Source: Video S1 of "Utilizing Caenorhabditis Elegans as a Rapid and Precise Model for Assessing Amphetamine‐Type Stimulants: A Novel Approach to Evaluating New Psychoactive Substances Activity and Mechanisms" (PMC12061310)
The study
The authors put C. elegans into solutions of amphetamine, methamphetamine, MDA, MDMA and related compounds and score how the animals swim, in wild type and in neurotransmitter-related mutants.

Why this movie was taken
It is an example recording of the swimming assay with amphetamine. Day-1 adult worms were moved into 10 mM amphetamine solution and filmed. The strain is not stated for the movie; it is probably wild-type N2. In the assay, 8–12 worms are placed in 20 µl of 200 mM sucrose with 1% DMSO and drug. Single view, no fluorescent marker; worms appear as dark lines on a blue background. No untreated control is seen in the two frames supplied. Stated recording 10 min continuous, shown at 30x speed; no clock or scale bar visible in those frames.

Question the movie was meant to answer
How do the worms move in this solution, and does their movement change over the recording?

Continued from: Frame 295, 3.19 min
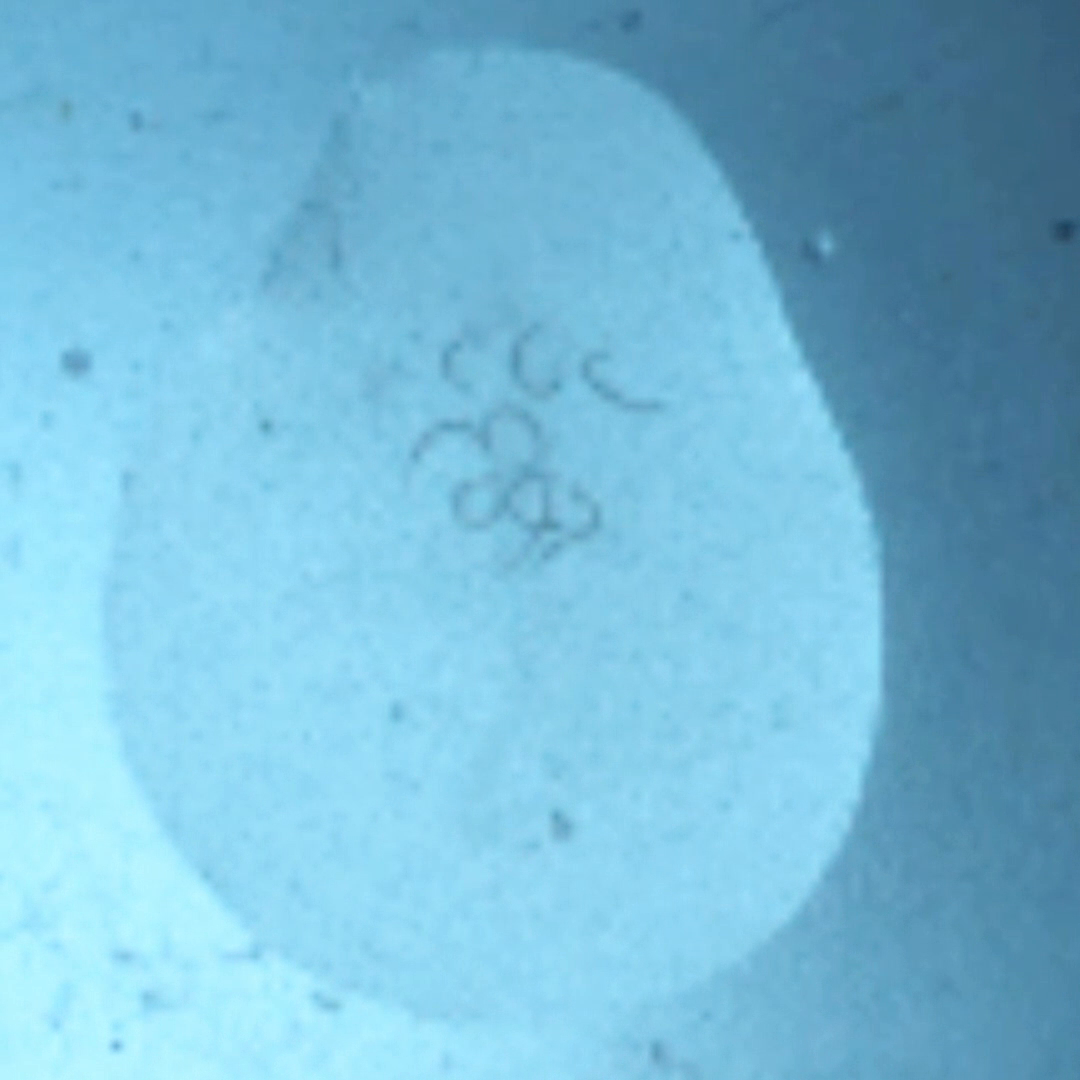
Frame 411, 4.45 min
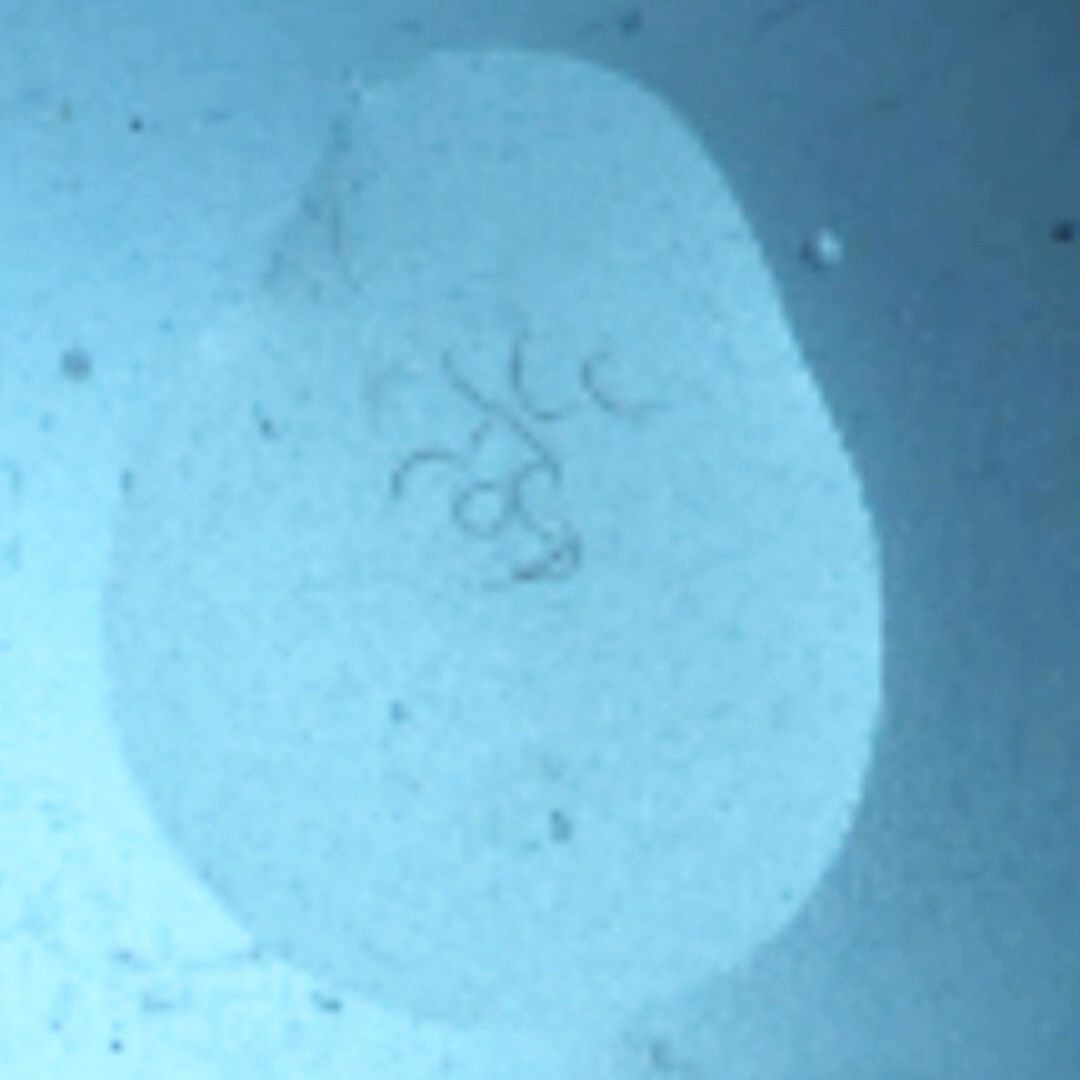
By about three minutes after release, the worms show almost no swimming, and most of the remaining change is slow unbending. The upper-left C opens step by step into a nearly straight body, its neighbour opens from a deep U into a wide hook, and the central arch widens into a shallow angle. None clearly swings to the opposite side, as a stroke would require. A pressurised worm's elastic body tends to straighten when muscle lets go, so this probably reflects contraction fading more than new bending.

Relaxation is uneven. The lower-left ring stays closed, so its one-sided contraction probably persists, while the rightmost curve barely changes. The left arch shifts a little with its shape kept, as passive drift would do. The lower-right tangle still rearranges, so some muscle activity may remain there.

This strengthens the case for fading motor drive, consistent with dopamine acting through DOP-3 or with inhibition through LGC-55, but cannot separate them. Slow unbending also cannot prove complete paralysis.

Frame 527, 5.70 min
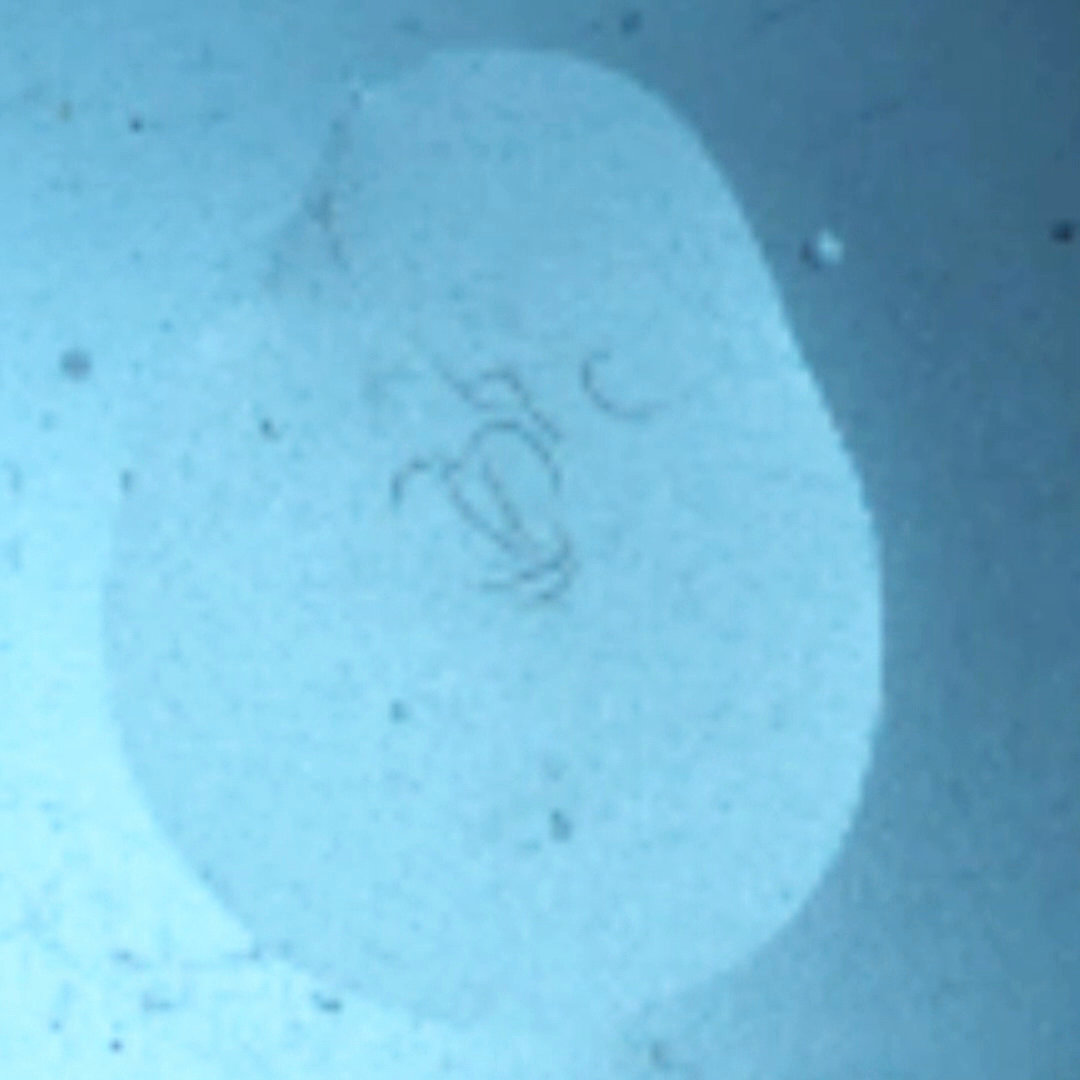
By about four and a half minutes after release, the worms are still not swimming, but they are not fully paralysed either. The lower-left ring, the most persistent coil so far, opens step by step into a wide C and then a nearly straight body over about a minute, and the hook beside it unbends in parallel. Neither swings through to the opposite side, so this again fits one-sided contraction fading and elastic recoil taking over.

Two changes look active. The central body goes from a shallow angle to an arch early on, and the upright body near the top straightens, then folds into a hooked arch within about 12 seconds and holds it. Drift should not fold a body that way, although overlap leaves some doubt about which animal bent. Muscle can therefore still shorten, and what seems lost is repeated alternation, probably through weakened motor-neuron drive. The rightmost curve and left arch barely change.

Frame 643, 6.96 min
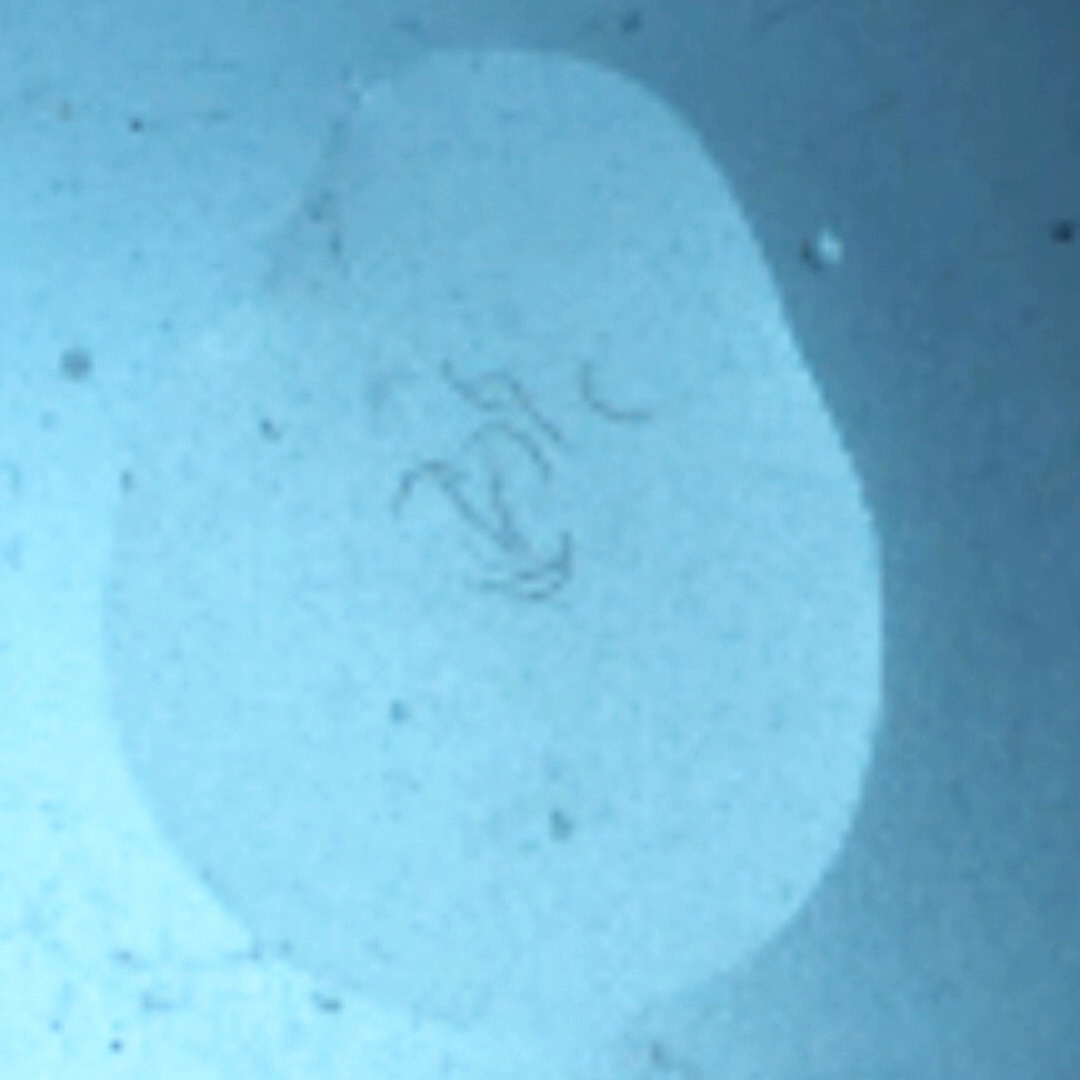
By about five and three-quarter minutes after release, the worms have almost stopped changing shape, and what remains is mostly slow unbending. The rightmost worm, which had barely changed for minutes, gradually opens from a hooked C into a shallower arc, and the hooked body near the top flattens along its bend. Neither swings through to the opposite side, so contraction is probably still fading and elastic recoil straightening them.

The central arch and the left arch largely keep their form. Small rearrangements among the overlapping lower bodies could be weak contraction or drift, and I see no fold as abrupt as the one in the last interval.

The group also remains near its release point, as expected without propulsive strokes. This points to deepening loss of motor drive, consistent with inhibition through DOP-3 or LGC-55, though neither is tested here. Retained curves show that the animals are not fully limp, or that recoil is incomplete.

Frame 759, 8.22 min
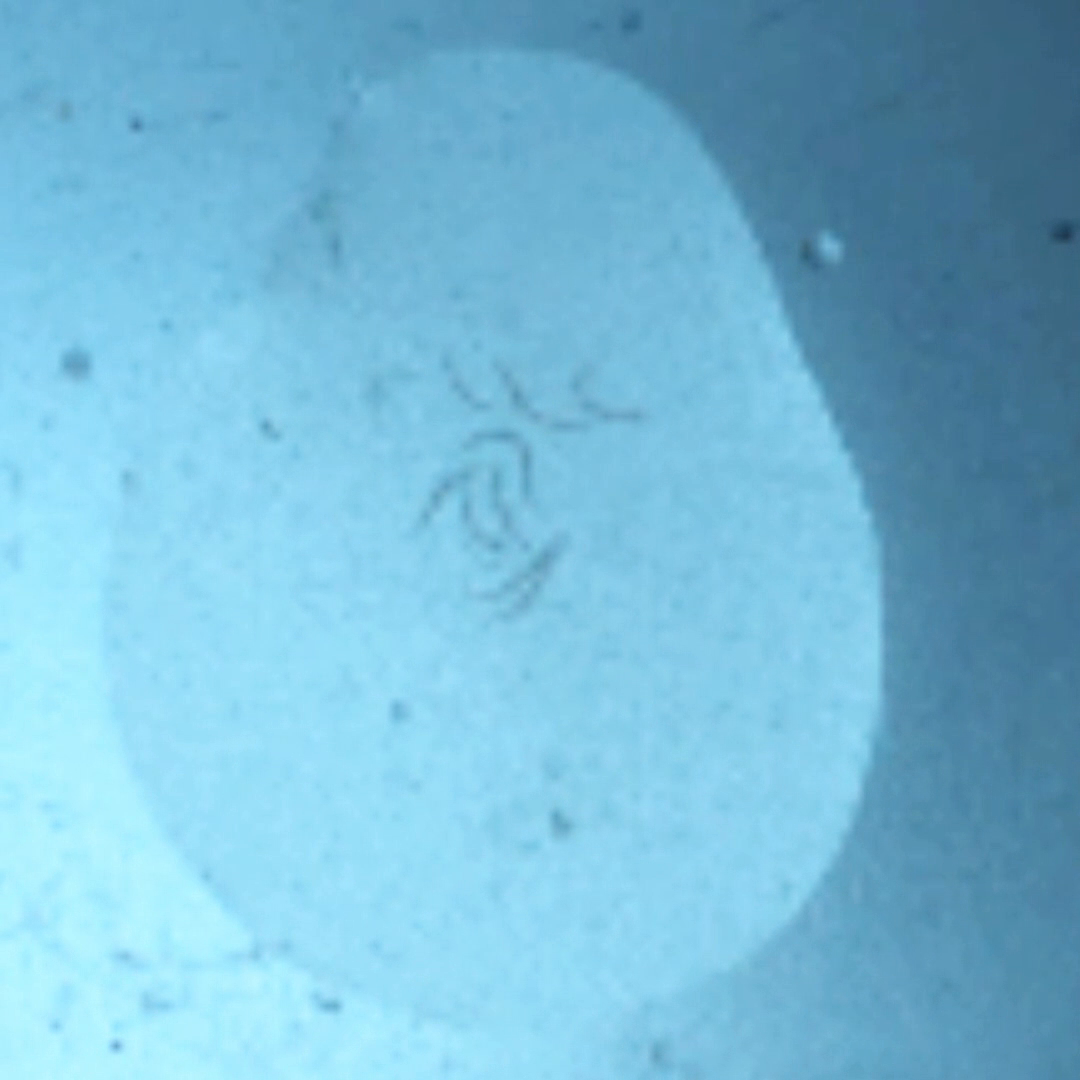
About seven minutes after release, the worms still show no regular swimming, but some can still contract their muscles. The clearest sign is the hooked body near the top: after holding its shape for most of a minute, it bows the opposite way within about 12 seconds. Elastic recoil should stop near straight, so this reversal probably needed contraction on the other side, although overlap with its neighbour leaves some doubt. The central arch also tightens into a hook, and the long body below it gradually bows.

Other changes still fit relaxation: the left arch straightens, and the lower hook opens quickly into nearly straight bodies. Several fast changes coincide, so a brief fluid disturbance may have contributed, but the rightmost worm barely moves then.

Isolated bends without a following stroke suggest that muscle and its motor input survive while rhythmic alternation fails, probably through dopamine- or tyramine-receptor inhibition, untested here.

Correction: my suggestion of steadily deepening loss of motor drive now looks too simple.

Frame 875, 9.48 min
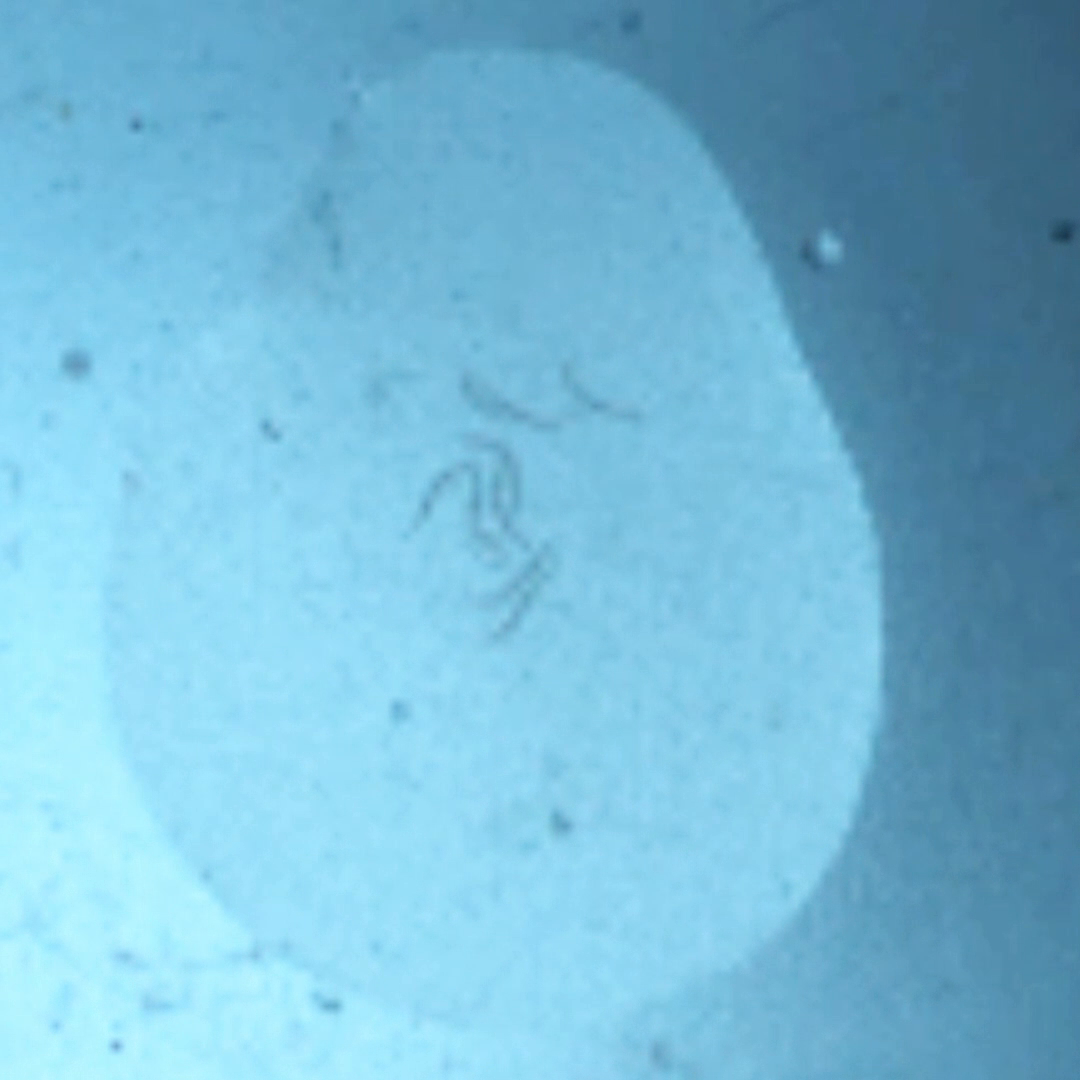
About eight and a quarter minutes after release, the worms still make no swimming strokes, but weak, local muscle activity persists. The clearest case is the central hooked body, which narrows, squares off, tucks its end in and then lengthens into a closer arc over about a minute. Passive recoil would only open it, so this probably needs contraction, although crossing neighbours blur its outline. The long body near the top nearly straightens, then regains a shallow bend on the same side; no opposite bend follows.

The rightmost worm opens only slightly, and the lower bodies stay almost straight. The upper-left worm comes to lie against its neighbour with little change in shape, which fits drift better than propulsion.

This supports failed rhythmic alternation with some muscle function spared. Strong dopamine or tyramine-receptor inhibition of the motor circuit could explain it, but without mutants or a drug-free control the movie cannot identify the receptor or prove the drug is the cause.

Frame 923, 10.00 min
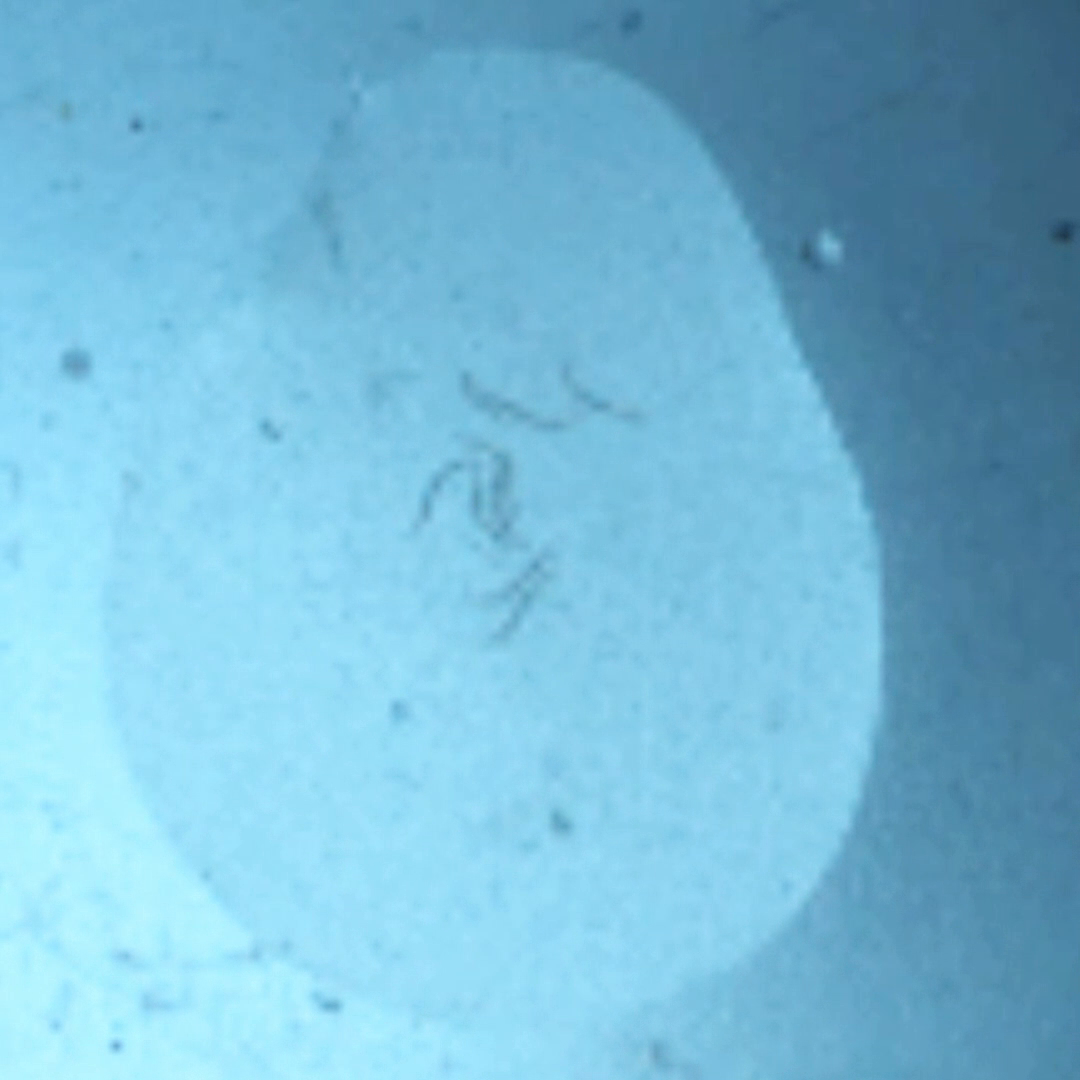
Nearly nine minutes after release, the worms still make no swimming strokes, though a little shape change continues in the central group. At about 9.5 min the crescent-shaped body there, which had just bowed outward, closes against its neighbour within a second or two. Slower changes follow until about 9.8 min, as a small outward kink disappears and the bend just below is redrawn, and then the packed bodies stay put. The first step is too fast for the slow unbending seen elsewhere, so it was probably a brief active movement; overlap hides which worm moved. The long body near the top, the left arch, the rightmost worm and the lower pair hardly change.

Over the whole recording, then, the worms went from a few seconds of active bending to tight, held coils, and finally to mostly open, nearly motionless bodies with occasional isolated bends. Rhythmic alternation failed early, fading in most animals within about twenty seconds of release, and did not return, while some muscle function lasted until late. This fits amine signalling suppressing the motor circuit, but cause and receptor remain untested here, and recovery after drug removal is not shown.

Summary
Swimming in worms depends on motor neurons that contract body-wall muscle on one side while relaxing the other, then switch. Amphetamine is known from other work to raise extracellular dopamine through DAT-1, and it can act on other amine targets. Here the drop held no worms from about 0.07 min until a pick wetted it near 1.2 min, so exposure lasted almost nine minutes on the labelled clock. The opening is a preview and not a baseline: the 0.00 min view matches about 9.26 min, and the 0.04 min view matches about 2.7 min. The labelled times may be too short. The paper's other swimming movies, stated to last as long, have about 600 frames against 924 here, so if all advance equally per frame, real intervals are about 1.5 times longer.

For ten to fifteen seconds after release most worms changed shape at nearly every view. By 1.9 min most were holding hooks or rings, and by 3.2 min regular strokes were not apparent. From 3.2 to 7 min the bodies mostly unbent slowly, probably as one-sided contraction faded. Isolated active-looking bends near 2.9 and 5 min and from 7 to 9.5 min show that some muscle function probably survived. By 10.00 min shallow, almost motionless bodies remained near the release point. Weakened motor drive, through DOP-3 or LGC-55, could explain this but is untested.

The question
The movie answers this partly. The worms did not show sustained swimming: they bent actively for some seconds, curled, held their bends, then slowly opened and nearly stopped, with occasional isolated bends. The change is clear from the quickly changing shapes just after release (1.26–1.4 min), the held rings and hooks (1.93–4.45 min), the uncoiling (4.45–6.96 min) and the open, almost still bodies (10.00 min).

The movie does not give a stroke rate before the drug acted, because the views are too widely spaced. Without a control in sucrose and DMSO, a mutant or a washout, it cannot establish amphetamine as the cause, identify the receptor, or show whether the effect reverses. In earlier work at lower doses, amphetamine paralysis was relieved by washing the drug out, and 200 mM sucrose is near physiological osmolarity (PMC10487411).

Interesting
1. The worms coiled before they opened. The drug may first unbalance the two sides of the motor circuit, then weaken both. Similar rings form in the paper's methamphetamine, MDMA and MDA swimming movies, so coiling is not special to amphetamine; in the methamphetamine and MDMA movies most rings are still closed at the end. I am fairly sure of the sequence here but unsure of the cause, since handling could start the coiling. Calcium imaging of dorsal and ventral muscle, with vehicle controls and *dop-3*, *lgc-55*, *ser-2*, *tdc-1* and *unc-25* mutants, would test this.

2. Isolated bends outlasted rhythmic strokes, including an S-bend near 2.9 min and an apparent reversal of curvature near 8 min. The drug may spare muscle while disrupting rhythm generation or its coordination. Confidence is moderate, because bodies overlap and fluid may have moved them. Filming single worms at 30 frames per second and activating motor neurons or muscle with light would separate these levels.

3. Worms relaxed at different times: the lower-left worm was ringed again by about 3.1 min and opened only after 4.7 min, when others had already opened. Drug entry or amine state may vary between animals. The variation is clear, but its cause is a guess. Measuring drug content per worm and comparing cuticle-permeable mutants with wild type would test entry.

